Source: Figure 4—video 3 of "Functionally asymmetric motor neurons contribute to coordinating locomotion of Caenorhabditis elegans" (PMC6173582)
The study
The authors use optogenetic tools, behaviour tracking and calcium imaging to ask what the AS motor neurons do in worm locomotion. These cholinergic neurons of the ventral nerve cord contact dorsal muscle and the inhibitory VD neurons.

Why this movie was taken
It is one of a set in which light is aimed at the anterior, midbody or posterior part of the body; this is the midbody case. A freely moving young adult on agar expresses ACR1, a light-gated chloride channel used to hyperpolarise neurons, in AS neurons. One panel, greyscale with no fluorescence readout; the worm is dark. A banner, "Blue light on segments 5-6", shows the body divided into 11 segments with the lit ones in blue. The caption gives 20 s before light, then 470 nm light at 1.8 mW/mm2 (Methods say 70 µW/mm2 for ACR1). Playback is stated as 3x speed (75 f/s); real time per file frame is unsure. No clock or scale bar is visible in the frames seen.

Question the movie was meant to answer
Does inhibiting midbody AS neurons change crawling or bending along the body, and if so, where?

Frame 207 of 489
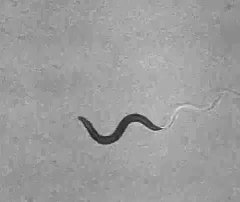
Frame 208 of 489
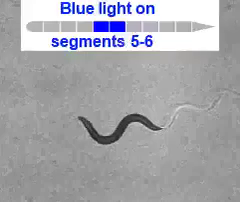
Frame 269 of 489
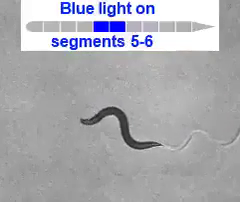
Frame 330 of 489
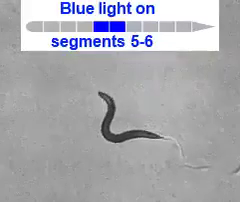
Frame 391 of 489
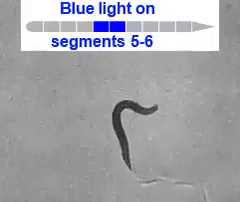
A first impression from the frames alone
The lit midbody may pass a bend according to its depth, not its side. Seen: very deep anterior bends still reach the tail after light onset. Examples are the bend present at 208, the one at 238-251, the opposite-side one at 265-293, and the one at 321-363. More moderate bends shrink at or behind the midbody: those entering around 224, 279, 293-307, 335 and 363. Bends on both sides appear in each group. The notes call the failure intermittent and ask about dorsal versus ventral; input depth explains more of the pattern. Known: B-type neurons are thought to respond to curvature just in front of them. Inference: losing AS drive lowers the gain of this relay, so only large anterior bends recruit the next segment. Sampling is about two frames per cycle, and deep bends also turn the path, so their grooves could guide the rear.

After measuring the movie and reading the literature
Wide sweeping bends pass a light-silenced midbody
In one worm whose midbody AS motor neurons were silenced with light, five of eleven bends crossed the midbody and four of ten uninterrupted ones reached the tail; these were mostly bends in which the front swept through a large angle, not those that were most sharply curved.

A crawling worm copies each bend from front to rear. This movie asks what happens when the AS motor neurons of the midbody are silenced. The limits come first. There is one worm and eleven bends; the movie with light on segments 3-4 did not show the same rule (0 of 10 bends); and slip over the agar could not be measured, so neural and mechanical causes stay unresolved.

The first reader saw correctly what passes. I rebuilt the midline in every frame and followed each bend. Before light 15 of 15 bends crossed nearly unchanged. Under light 5 of 11 reached the region behind the lit zone at 31-44 degrees and 6 shrank to 12 degrees or less. Four of ten reached the tail; the eleventh was cut off by a reversal.

The explanation is partly right. If depth means how sharply the front is curved, it predicts nothing (R2 0.06 behind the lit zone, 0.01 at the tail): bends of 41 and 38 degrees faded while bends of 29 and 32 crossed. If depth means the total angle through which the front sweeps, it predicts output at both places (R2 0.67 and 0.71), although the groups overlap, the measure was chosen after the first failed, and it weakens to 0.51 when confined to the body ahead of the light.

'Not its side' mostly survives. Just behind the lit zone, four of six bends on one side crossed against one of five on the other (p=0.04). But this goes to p=0.13 when the bend begun before light and the reversal bend are dropped, to p=0.12 once swept angle is held, and vanishes at the tail (p=0.41). A local offset to one side near the lit zone is real in the averages (+0.5 to -9.8 degrees), but dorsal and ventral cannot be told apart.

A threshold is not supported. A slow, delayed follower fits better than a scaled copy, also out of sample, and a dead zone adds nothing. Yet slow following is not peculiar to the lit zone: it also appears in unlit body and, in another movie, before light. A slack rear towed round corners would likewise keep large turns and lose wiggles, and the authors describe the tail dragging behind. I rate towing as likely as anything neural, or likelier.

The paper reports block in about half of animals and plots one kymograph in which one band clearly crosses, but it averages over bends. Local paralysis and proprioceptive thresholds are known. What is left as new is bend-by-bend selection within one animal. The test is the same plot, with slip measured and the vulva marked, in all the authors' midbody animals.

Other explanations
1. Neural depth gate or lower gain (the reader's inference). For: swept angle predicts output at s=60 and s=80. Against: peak curvature does not; bends of 41, 38 and 38 deg fade while 29 and 32 cross; a dead-zone threshold adds no fit; fails to repeat with segments 3-4 lit (0 of 10). About 0.25.

2. Passive towing: a slack rear dragged round a corner keeps net turns and smooths wiggles. For: the authors describe the tail 'dragging behind'; swept angle, i.e. turning, is the best predictor; no side effect at s=80. Against: a mean offset at s=60 (-9.8 deg) that towing alone would not give. Not tested: slip measurement failed. About 0.5.

3. Side gate (dorsal versus ventral). For: 4 of 6 versus 1 of 5 at s=60, p=0.043; p=0.008 with area held. Against: p=0.127 on the 9 cleaner bends, p=0.12 with swept angle held, nothing at s=80 (p=0.41). The vulva is not resolvable. About 0.2, only as a local offset near the lit zone.

4. Steering: the worm turned towards one side in this period, so large bends are mostly negative (the two largest of 11). This confounds size and side; mean K at s=30 changed little (-0.9 to +1.9 deg). About 0.2.

5. Light patch missing the target in some postures: beam not visible, untested. About 0.15.

6. Segmentation artefact: the same code finds 15 of 15 bends before light. Under 0.03.

Rivals 2-5 are not exclusive.

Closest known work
Nearest: PMC6173582 (source; opened in passages). Same manipulation, block in about half of animals, dragging tail. Left as new: the within-animal, bend-by-bend selection by swept angle (5 of 11 cross), in one worm.

PMC5780042 (Fouad 2018; opened in passages): local muscle or neuron inhibition, residual small waves, tail often oscillating independently and faster; cites Wen 2012 for B neurons copying the bend in front; AS neurons 'not investigated'. Here the rear loses bends.

PMC8560089 (Ji 2021; opened in passages): viscoelastic relaxation and proprioceptive thresholds; concerns rhythm generation, not relay across a silenced AS zone.

PMC6145852 (Olivares 2018; opened in passages): model with AS to VD carrying dorsal rhythm to the ventral side; no bend selection.

Wen 2012 did not come up in the search and was not opened.

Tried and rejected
My first version gave side an independent role. Rechecking removed it: p=0.127 without the bend begun before light and the reversal bend, p=0.12 with swept angle held, p=0.41 at s=80. I also first wrote that the segments 3-4 movie lacked deep crossing before measuring it; it is now measured, and no predictor works there.
Low-pass as a signature of the lit zone: rejected, it also appears in unlit body and before light.
Vulva from straightened averages: not resolvable. Final curl is positive at midbody, which if ventral would make negative dorsal; unresolved.
Background registration for slip: implausible speed and path, discarded.
Dead-zone threshold: no gain in the main movie.
Swept angle was added after peak curvature failed, so it is a post hoc predictor.

